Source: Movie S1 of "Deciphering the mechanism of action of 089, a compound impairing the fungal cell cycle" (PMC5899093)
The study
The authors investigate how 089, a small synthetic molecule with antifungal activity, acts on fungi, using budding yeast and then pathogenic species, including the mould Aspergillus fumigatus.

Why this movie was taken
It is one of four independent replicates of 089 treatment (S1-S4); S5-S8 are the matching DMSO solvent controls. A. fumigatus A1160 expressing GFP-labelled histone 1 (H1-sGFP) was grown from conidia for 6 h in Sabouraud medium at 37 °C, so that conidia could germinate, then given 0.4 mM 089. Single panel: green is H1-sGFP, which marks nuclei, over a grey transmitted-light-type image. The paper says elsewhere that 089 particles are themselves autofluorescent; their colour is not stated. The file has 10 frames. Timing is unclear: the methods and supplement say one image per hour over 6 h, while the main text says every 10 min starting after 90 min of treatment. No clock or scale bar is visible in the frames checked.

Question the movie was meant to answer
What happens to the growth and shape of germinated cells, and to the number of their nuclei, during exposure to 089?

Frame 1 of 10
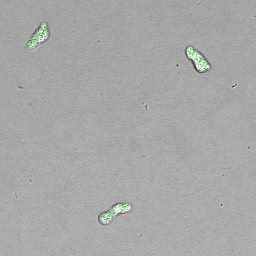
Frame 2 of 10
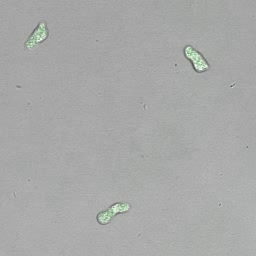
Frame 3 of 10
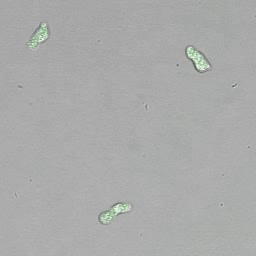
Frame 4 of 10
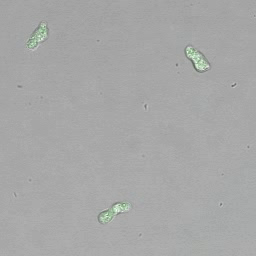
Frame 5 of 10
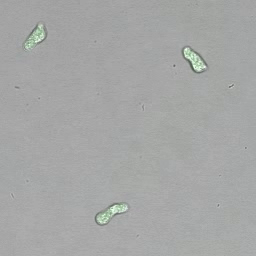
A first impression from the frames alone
H1-sGFP-channel signal fills whole germlings as fine speckle, with no discrete nuclei from the first frame. Seen: signal occupies almost the full outline of every cell, and no frame shows compact nuclei with dark cytoplasm between them. By the earlier notes, DMSO movies S5-S7 begin with countable nuclei and 089 replicates S2-S3 look like this movie. Known: H1 is chromatin-bound and should be nuclear. Inference: either 089 releases or degrades nuclear histone (nuclear envelope failure, chromatin breakdown, death), or autofluorescent 089 or stressed cytoplasm masks the nuclei, or the overlay was displayed with higher gain. The background question about nuclear number assumes nuclei stay countable, so this change is not explained by it.

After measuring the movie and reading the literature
Drug-treated mould cells show no countable nuclei
In 17 of 17 mould cells treated with the antifungal 089, green light that should mark separate nuclei fills the whole cell from the first frame, so these movies cannot show whether nuclei divided; the cause, drug glow or loss of the nuclear label, is untested.

The cause cannot be tested here: there are no raw channels, untagged treated cells or DNA stain. What can be tested is whether nuclei are visible.

Histone H1 sits on chromatin, so an H1-sGFP germling should show a few green balls in darker cytoplasm. DMSO movies S5, S6 and S8 do, from the first frame. In 089 movies S1, S2 and S4, 17 of 17 whole cells instead carry green through nearly the whole cell, with no separable nucleus by eye.

Measured cell by cell in frame 1, 69-95% of a treated cell lies above half its bright level, against 37-57% in five outlined DMSO cells; the bright level is 29-53 against 93-101. The masks were not drawn identically, and an earlier automatic measure overlapped between groups, notably S2. Added test nuclei stood out in 19 of 19 pieces at twice the local signal, 16 of 19 at equal signal and 6 of 19 at half. So nuclei of control brightness are absent; faint ones are not excluded. The 'fine speckle' is mostly noise or compression in S1 and only partly persistent in S4.

What is the green? The paper says 089 is autofluorescent and enters the cytoplasm, and Fig 4c shows washed cells with much the same green. Its Methods name A1160 there and the H1-sGFP strain only for nuclear counts. If Fig 4c cells are untagged, which is inferred, histone is not needed for the signal.

That account is incomplete. A glow of 22-36 units should not hide nuclei near 95, so gain was lower or nuclear label was dimmed or lost. Specks in the medium are not green either. True H1-sGFP dispersal remains possible at about 20%. Histone-tag loss marks conidial death in A. fumigatus, but the source scores 0.4 mM as growth inhibition, not death, in A1160, and olorofim-arrested hyphae keep visible nuclei.

The nearest known result is Fig 4c of the source itself. What is left is a limit on the assay: growth arrest is visible, but 'nuclei did not divide' cannot be read from S1, S2 or S4. I make no claim about S3, which I did not see. Deciding tests are equal-limit raw channels, 089 on untagged cells, spectral separation, a DNA stain, and filming from drug addition.

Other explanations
1) H1-sGFP leaves nuclei or is cleaved and GFP spreads (about 20%, lowered). For: control-bright nuclei are absent and lower, spread signal fits dilution. Against: similar green in Fig 4c in cells not described as GFP-tagged; at 0.4 mM the paper scores A1160 about 0.7, hyphal inhibition rather than death (Fig S5a), and treated conidia still swell slowly (Fig 4d). Needed and not runnable: untagged control, DNA stain, blot.
2) Gain or display alone, nuclei normal (about 12%). For: merged compressed files, DMSO nuclei near display ceiling, gain unknown; weak nuclei at 0.5x are detected in only 6 of 19 pieces. Against: a linear gain change keeps the nucleus-to-cytoplasm ratio, and DMSO cells have near-dark cytoplasm.
3) Untagged or poorly expressing strain in treated wells (about 8%). For: would resemble Fig 4c. Against: legends say H1-sGFP. Not testable here.
4) Focus, bleaching or compression as main cause: rejected. Outlines are sharp, signal stable, and DMSO nuclei remain distinct when degraded to S1 resolution.

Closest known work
Nearest: PMC5899093 (source, opened): same cells, drug and cell-wide green, called internalised autofluorescent 089 in Fig 4c. Left over: the link to the H1-sGFP movies, and that nuclei are not countable in S1, S2, S4.
PMC7345704 (passages opened): H1-GFP A. fumigatus under olorofim; mitosis stops but nuclei stay observable. Different drug, hyphae, no cell-wide signal reported in those passages.
PMC10871163 (passages opened): loss of H2A:mRFP in A. fumigatus conidia as a nuclear-integrity and death marker under hydrogen peroxide. Bears on rival 1; different stress, tag and flow-cytometry readout.
PMC6095493 (passages opened): H1 moves between nuclei in A. nidulans, not a cell-wide spread after a drug.
PMC12884456 (opened for histone/nuclei terms, no match). Eight searches (23-26, 31-33, 36) returned no title or opening reporting cell-wide H1-GFP after 089.

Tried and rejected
Averaging ten registered frames for hidden nuclei: none seen in S1, S2 or S4 crops, though some S1 crops cut the cell. Halo-including masks and the misplaced S1 polygon were not used. Reading S1 speckle as granules: rejected, pattern not persistent. My first draft claimed discs at 1x were clearly detected, from one cell; across pieces it is 16 of 19, so the claim is narrowed. S3 and S7 could not be viewed.

